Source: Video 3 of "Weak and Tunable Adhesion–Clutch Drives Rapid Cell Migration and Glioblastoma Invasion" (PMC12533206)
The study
The authors ask how fast-moving cells exert force on their surroundings, testing the role of shootin1b, a splice variant of a neuronal protein that links actin flow to adhesion molecules. They use mouse bone marrow-derived dendritic cells, and human glioblastoma cells in other experiments.

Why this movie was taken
It compares a wild-type (WT, top row) and a shootin1b knockout (KO, bottom row) dendritic cell by traction force microscopy. Cells sit on a soft laminin-coated polyacrylamide gel (about 266 Pa) holding 200-nm fluorescent beads, under collagen gel plus Matrigel with 200 ng/mL of the chemoattractant CCL19. Bead movement reports gel deformation by the cell: green marks original bead positions, red displaced positions; overlap looks yellow. Blue is CMFDA, a dye filling the cell. Left panels overlay transmitted light (DIC), cell and beads; right panels show beads with the cell boundary dashed. Confocal images were taken every 3 s; the matching figure series lasts 270 s. No clock or scale bar is visible in the supplied frames.

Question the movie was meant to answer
Where and how much do beads move under each cell, and does this differ between WT and KO?

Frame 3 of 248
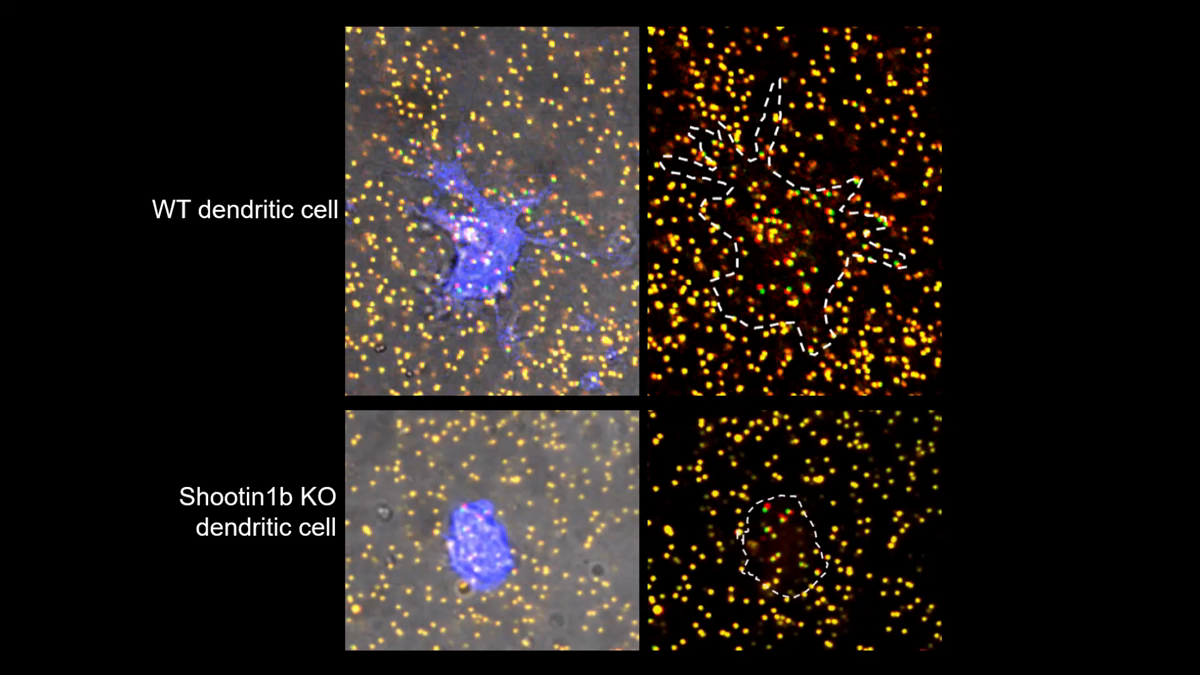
Dendritic cells crawl quickly toward lymph nodes by following chemokines such as CCL19, which they sense through CCR7. Inside their protrusions, actin polymerizes at the leading edge and flows rearward. That flow moves the cell only if something grips it to the outside. In neurons, shootin1 acts as this "clutch", coupling actin flow to the adhesion molecule L1-CAM, which can engage laminin. The experiment asks whether shootin1b does the same job here: if the clutch is lost, actin could slip and less force should reach the soft laminin-coated gel.

The WT cell is already extended and mechanically engaged. Its CMFDA-filled body sends out several thin, branching protrusions in different directions, and beads beneath the body and along several protrusions are separated from their original positions, while most distant beads still overlap theirs. The gel is therefore strained locally by the cell, out into the processes where a clutch would be expected to work.

The KO cell is compact and oval, without long protrusions. Its gel is not undisturbed: a few beads are shifted, mainly near one end of the cell, so some force transmission remains, probably through other adhesions or actomyosin contraction. One frame cannot show whether these shapes persist, and this is one cell per genotype.

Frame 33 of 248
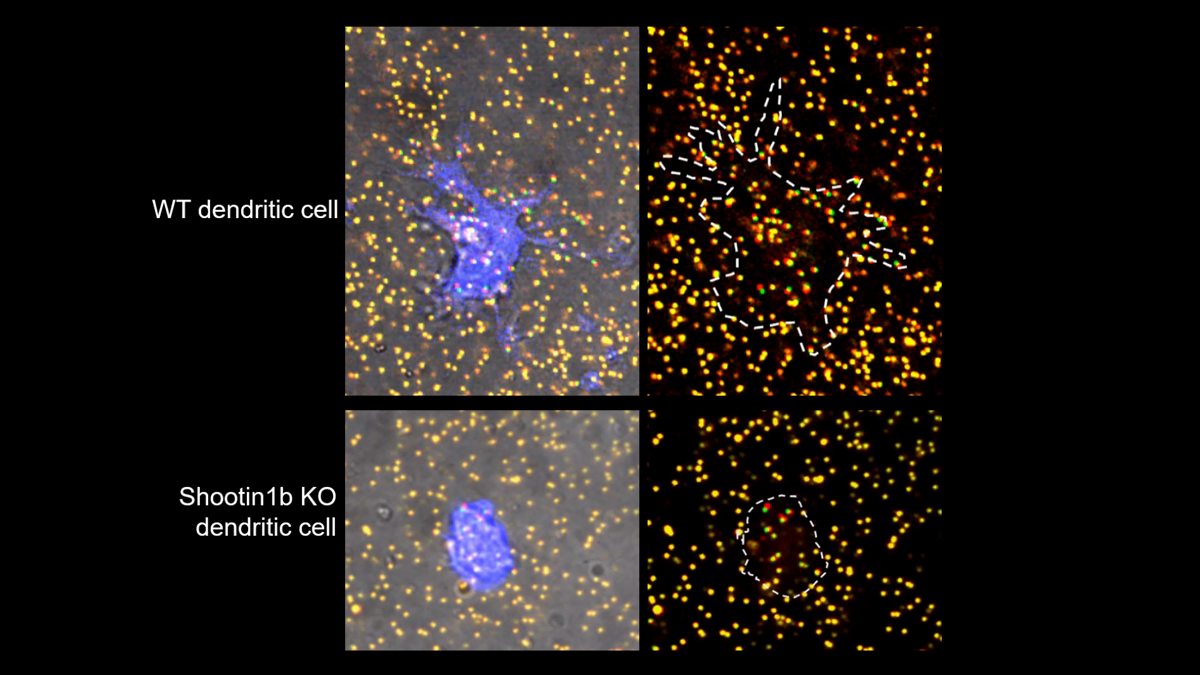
Neither cell has visibly changed. The WT cell keeps the same protrusions and the same separated bead pairs under its body and processes. The KO cell stays compact, with the same few shifted beads near one end.

This should not be read as steady adhesion or constant traction. Migrating dendritic cells usually remodel thin protrusions within tens of seconds, and actin flow loads and releases adhesions on a similar scale, so such complete stillness in both cells at once is more likely a held opening image than a biological pause. A 270 s series imaged every 3 s would give only about 90 images, fewer than the 248 video frames, which fits with images being repeated.

The genotype contrast described earlier therefore still rests on a single moment. Whether the WT cell's gel strain rises, relaxes or follows its protrusions, and whether the KO cell's shape persists, remains open.

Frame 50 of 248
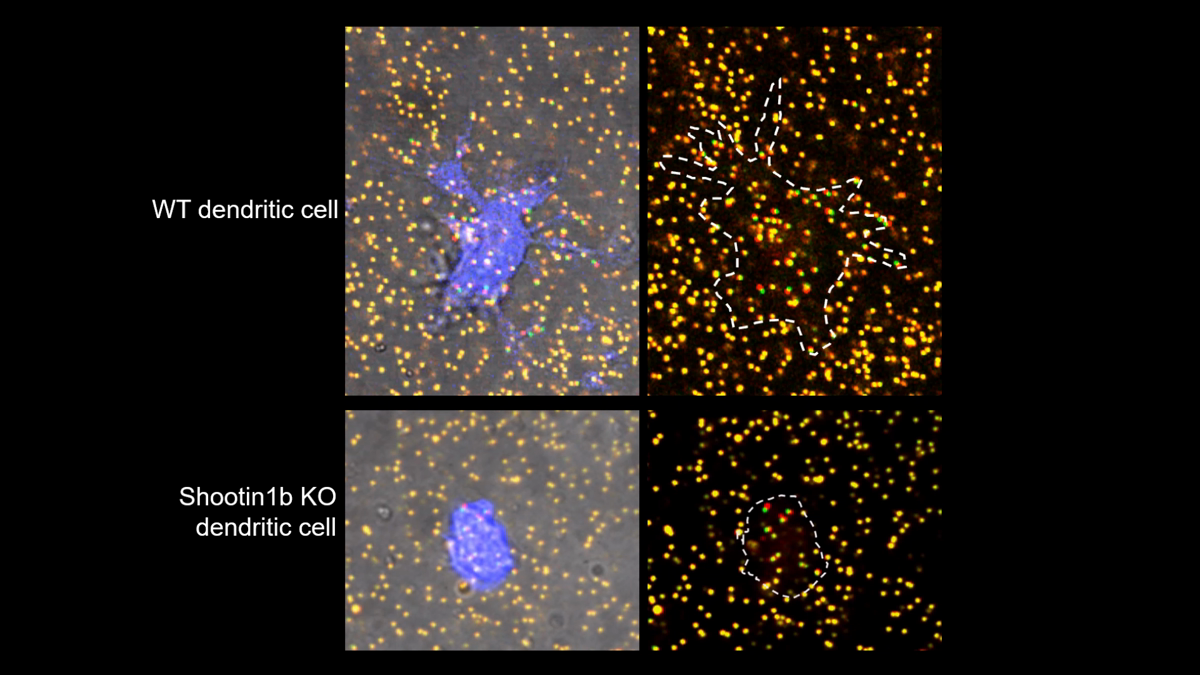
The WT dendritic cell is now remodelling its protrusions as its body shifts toward the upper right. Its upper-right process has broadened and gained a faint, thin fringe, while an arm on the opposite flank has drawn in and the neck of the upper-left protrusion has narrowed. Actin assembly probably drives the spreading and actomyosin contraction the withdrawal, though neither is labelled. This change after a motionless stretch supports the held opening image proposed earlier.

The cell keeps its grip as it changes shape. Beads remain separated under the body and along the right-hand processes, and newly separated pairs appear beside the lower process, suggesting that traction is redistributed locally. Clutch engagement by shootin1b could explain this, but bead motion alone cannot identify the molecule.

The KO cell barely changes its outline or its few displaced beads in this first new image. One image step is too little to judge whether it is immobile.

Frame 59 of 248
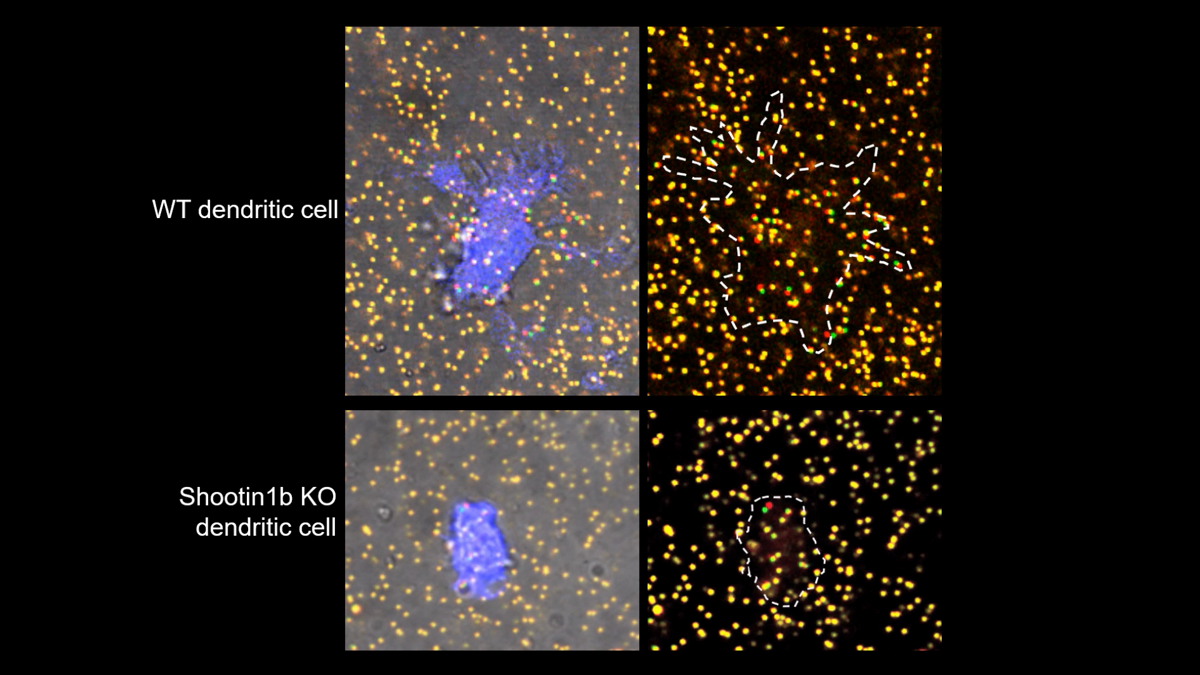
The WT cell is putting its growth into one broad front while paring back other processes. The upper-right protrusion widens steadily into a ruffled fan with finger-like folds, the thin upper extension of the upper-left branch shortens, and the fringe along the lower-left flank draws in. Branched actin assembly in the fan and actomyosin contraction elsewhere would explain this, though neither is labelled.

Traction does not simply follow the newest membrane. The clearest separated beads stay along the right-hand processes and beside the lower process, even as that process's dye-filled link to the body fades. It is probably still attached and under tension, whereas most beads beneath the growing fan show little separation.

The KO cell is no longer motionless: it narrows and extends slightly at its lower end. One bead pair at its upper end stays clearly separated while neighbours come closer to overlap. Without shootin1b it can still change shape and pull, but its visible gel strain is more confined.

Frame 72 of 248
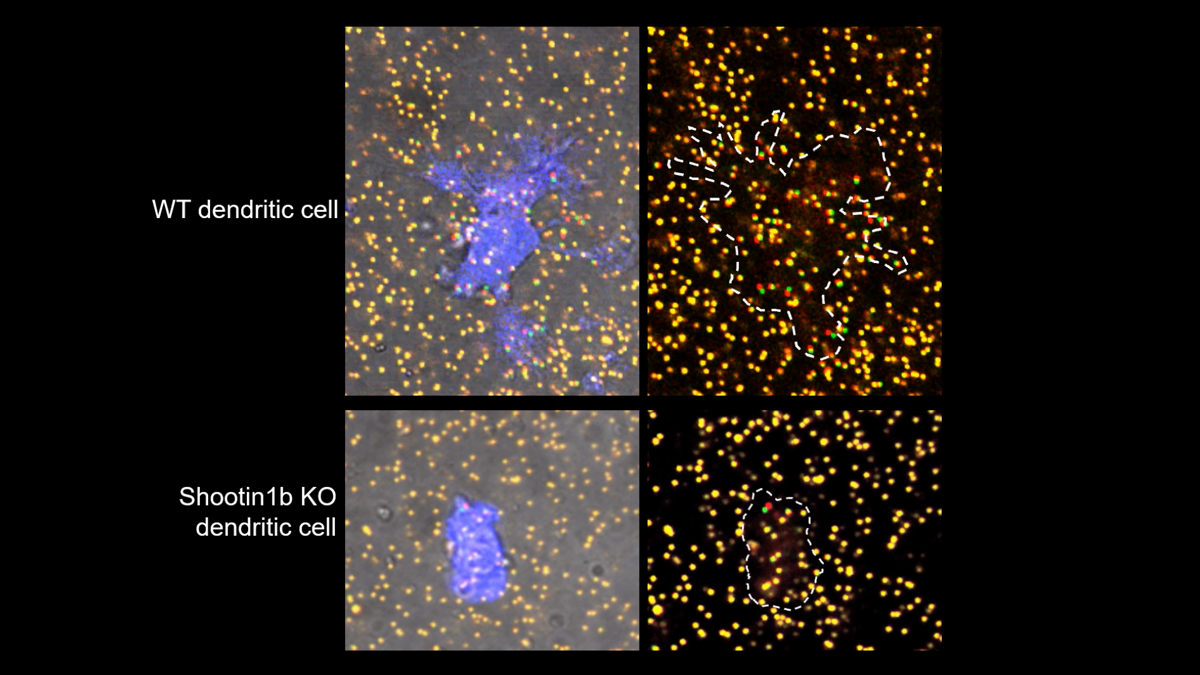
The WT cell keeps pushing its upper-right front outward while also re-inflating a process that looked as if it was being lost. The fan advances and splays into ridged, finger-like folds, consistent with continued actin assembly, while the narrow upper extension shortens and the lower-left flank draws in. In the lower process the CMFDA signal strengthens and spreads: cytoplasm has probably flowed back in, or the process has settled into the focal plane. This weakens my earlier reading of a fading link.

Traction is beginning to appear at the fan's margin rather than its leading edge. A bead at its right, rear flank is now clearly separated, but the displaced bead lies toward the fan's interior and advancing side, not back toward the cell body. This fits contraction drawing that margin inward; it is not the rearward pull expected from a clutch at the leading edge. Beads under the leading edge still overlap. The pairs beside the lower process stay separated and more appear at its end, so this process is starting to pull harder.

The KO cell raises a small pointed protrusion at its upper end and broadens below. The same upper bead pair remains its clearest displacement, so it can protrude without visibly spreading gel strain.

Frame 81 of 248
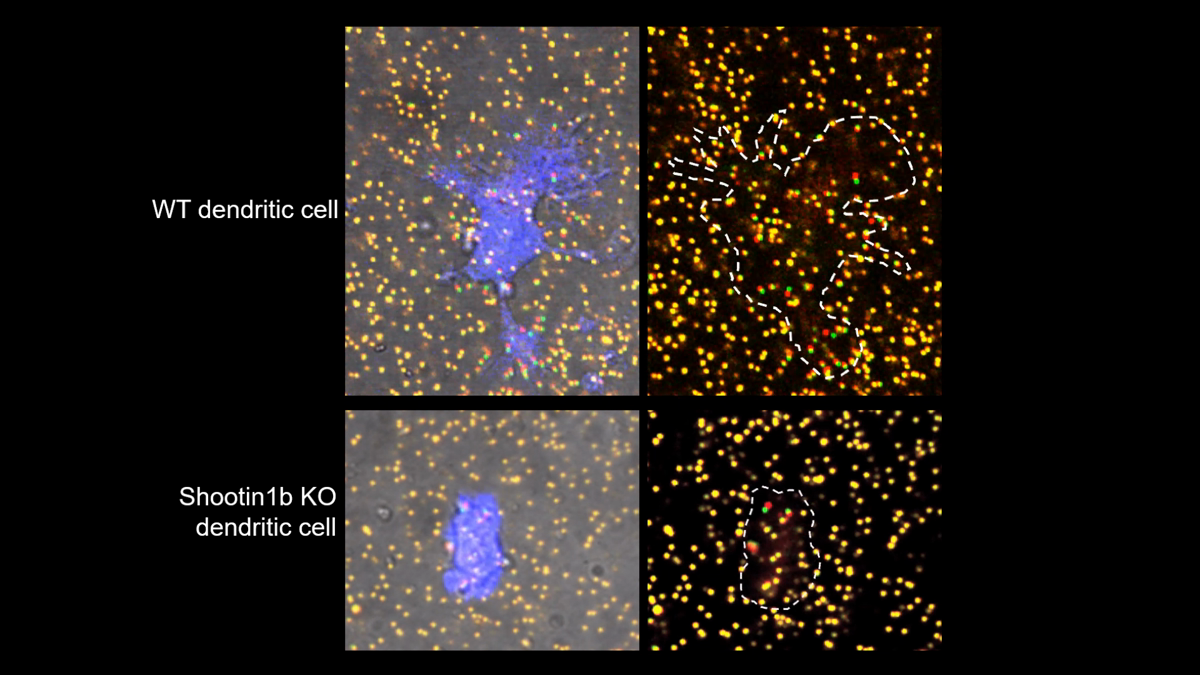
The WT cell is advancing its fan while its lower process becomes a pulling anchor. The fan spreads upward and outward with longer finger-like extensions, consistent with continued actin assembly, and the lower-left flank keeps drawing in. The lower process is now a tapered, dye-filled strand joined to the body by a thin neck, and its tip reaches farther out. This continuity supports the earlier idea that the process was never lost. The right-hand process thins, and its far end loses dye.

Several new bead pairs separate around the end of the lower process, about twice as many as in the last note, and their displaced beads lie toward the body. The process is therefore being loaded between the body and an attached tip. In the fan, the flank pair separates further, still toward the fan's interior, and beads beneath the fan show only slight inward shifts, so extension outpaces strong traction there.

The KO cell has withdrawn its small upper point and bulges at its lower-left end. The upper bead pair persists and a few neighbours shift slightly, so its deformation stays weak and mostly under the body. Protrusion there is short-lived, though whether lost clutch coupling causes this cannot be told from one cell.

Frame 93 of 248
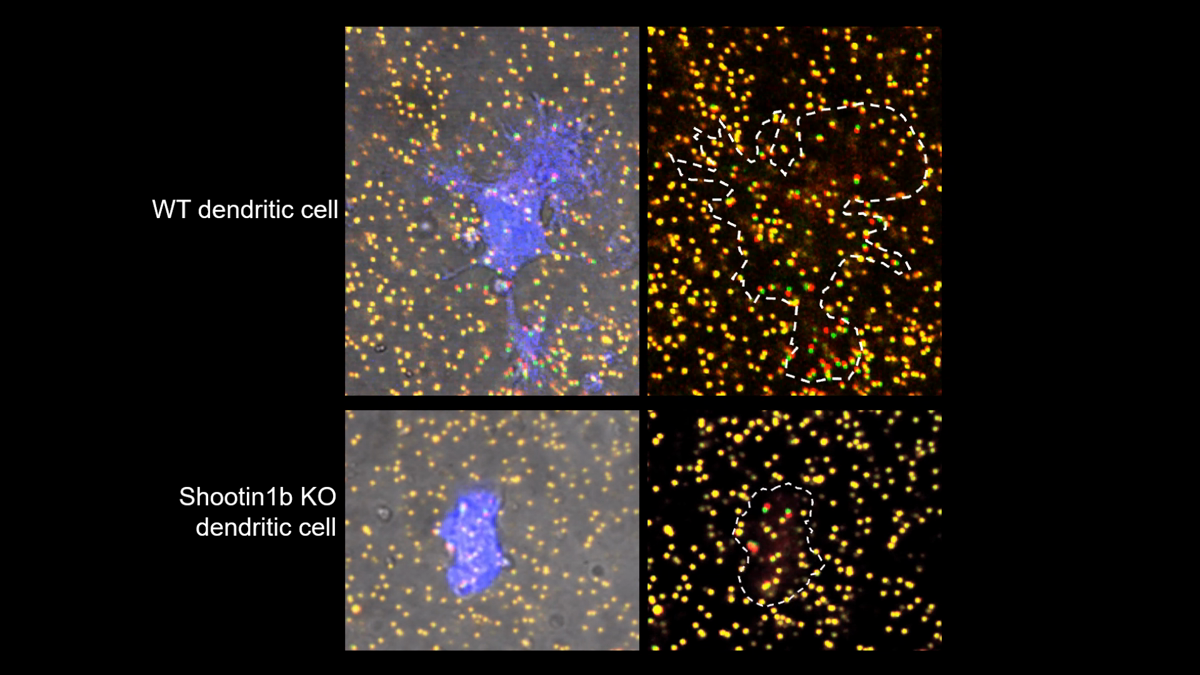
The WT cell is now stretched between an advancing front and an anchored lower process. The fan's upper edge moves outward with spiky extensions while its right-flank fingers shorten and a small lobe grows back beside the body, so it reshapes rather than simply widening. The lower process narrows into a longer stalk. Still more separated bead pairs cluster around its end, and in the clearest pair the displaced bead lies nearer the body. That direction fits inward pulling through an attached tip, probably by actomyosin or rearward actin flow, and supports the earlier idea of a tether. The fan is beginning to grip as well: beads beneath it have shifted slightly inward, though far less than those at the lower process, so the strongest traction is still at the opposite end from the growing front.

The KO cell develops a bulge on its upper-left side and a small point on its lower-right, while its lower end narrows. Its upper bead pair hardly changes and no broad new strain appears. Its cortex is clearly active; what is lacking is widespread gel deformation. Weak clutch coupling could explain that, but so could its smaller contact area.

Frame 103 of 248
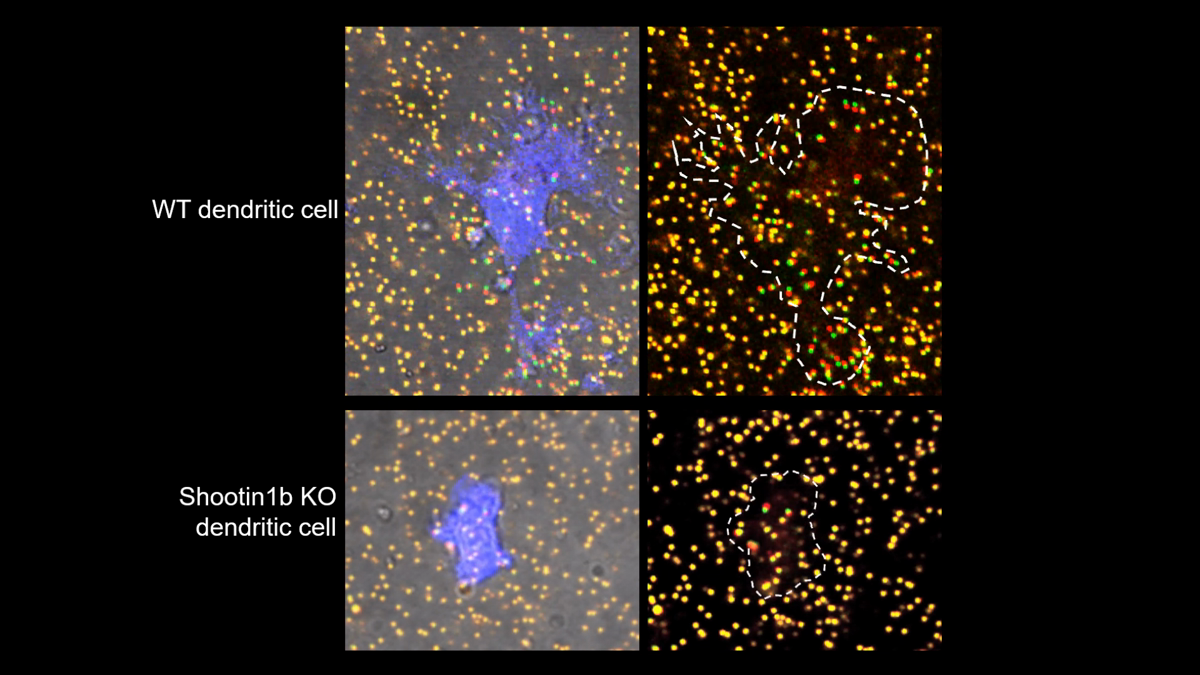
The WT cell has begun to load the gel strongly at its advancing front. Soon after the last note, a small cluster of bead pairs separates at the fan's upper edge and stays separated, with the displaced beads lying nearer the body. In the overlay, dye-poor membrane reaches this spot only a few images earlier, so force builds within roughly 10 s of its arrival. Inward displacement beneath an outward-moving margin is what a gripping clutch would produce as actin flows rearward, with shootin1b a candidate. The bead panel shows this pair separation slightly later than the overlay does, so the two panels should not be compared for timing.

The rear keeps contracting: the thin lower-left process withdraws, and the body tapers into the stalk. Beads around the lower process still point inward, so the cell is probably pulling against anchors at both ends.

The KO cell moves as a whole toward its upper end, by about a tenth of its length, as it sharpens its left bulge and draws up its lower end. Its few bead pairs look closer together or dimmer, suggesting partial relaxation, though a focus change could contribute. It can therefore advance without a comparable bead displacement under its front.

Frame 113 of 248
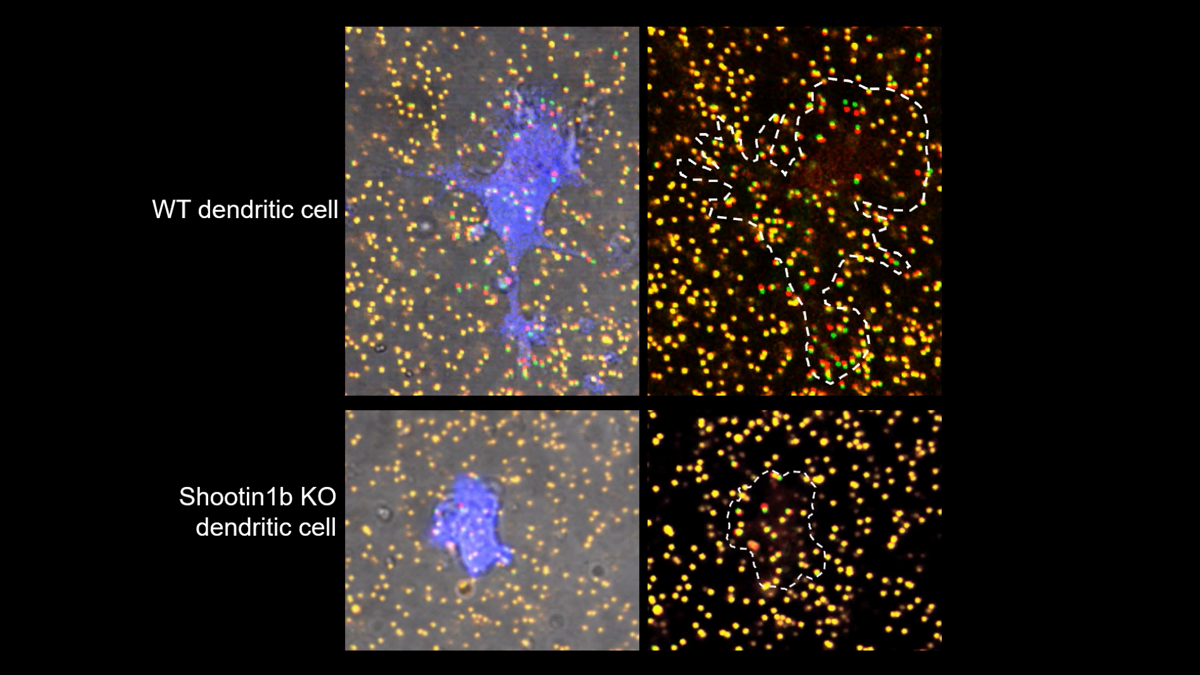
The WT cell is now consolidating its front instead of widening it. Cytoplasm draws in from the fan's right side and its feathery fingers shorten into dense ridges, while the upper tip holds its ground. Bead pairs beneath that tip separate further, the displaced beads still toward the body. Gripped membrane may therefore persist while weakly anchored membrane folds back, which a clutch would favour. The dashed boundary still encloses the right side, so thin, dye-poor membrane may remain there.

The rear keeps contracting. The lower process loses its side fringe and gathers its dye into a narrow strand, and the upper-left branch thins to a thread. Many beads around the lower tip remain displaced, but their average shift has already eased, so the tether still holds while some of its contacts begin to let go.

The KO cell retracts its lower end, rounds its lower-right point into a knob and broadens at its upper left. A few beads near its upper end show small separations, so the partial relaxation suggested earlier is not sustained, but strain remains weak and local.

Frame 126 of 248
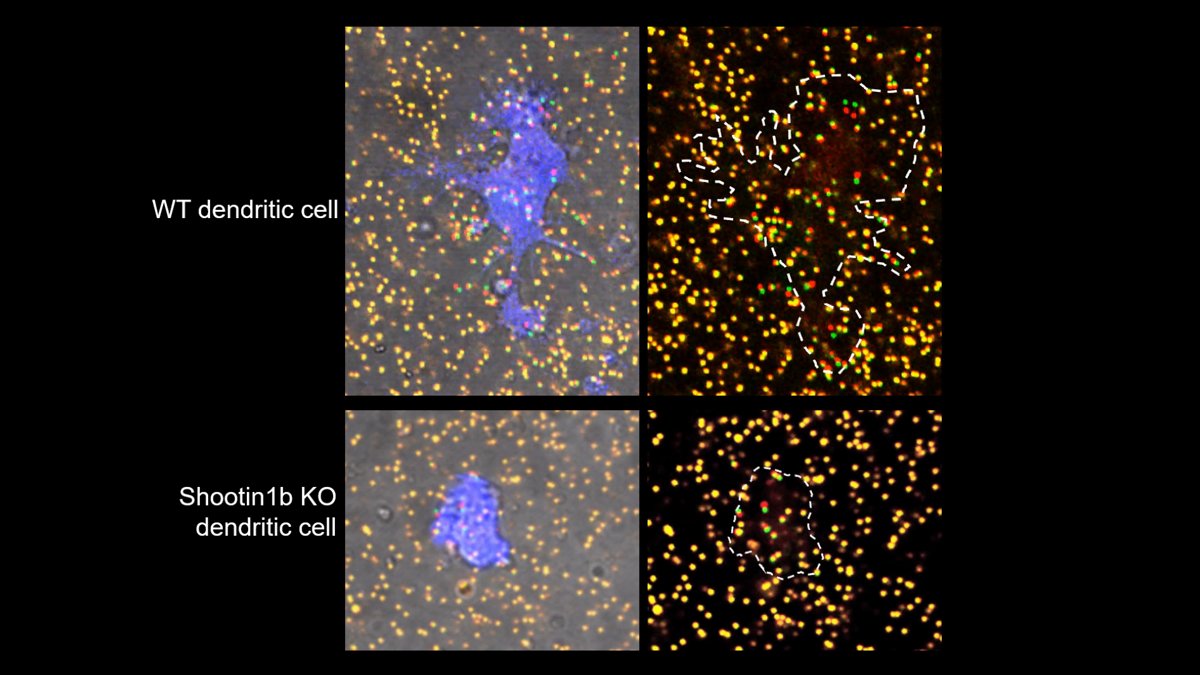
The WT cell is shifting its load forward as it releases its rear anchorage. The far tip of the lower process withdraws in steps and rounds up, its stalk thins almost to a thread, and several separated bead pairs at the old tip return close to overlap as the gel springs back. Further outer contacts have probably detached under contractile tension, while displaced beads nearer the body show that others hold. Over the same interval, beads beneath the rear half of the body and along its lower-left flank, which had nearly overlapped, begin to separate, with the displaced beads toward the front. Tension once borne by the tether is probably now carried by contacts closer to the body.

The front keeps its grip as it reshapes. The ridges on the fan's right side fold into a smoother body edge, while the upper tip regains a dye-filled, fringed lobe and the upper-left branch grows feathery again. Beads beneath the tip remain strongly displaced toward the body, so front and rear now pull the gel toward each other.

The KO cell draws up its lower end, and its lower-right knob narrows to a short spur. A few bead pairs under its upper half stay separated, so contraction still reaches the gel, but only locally.

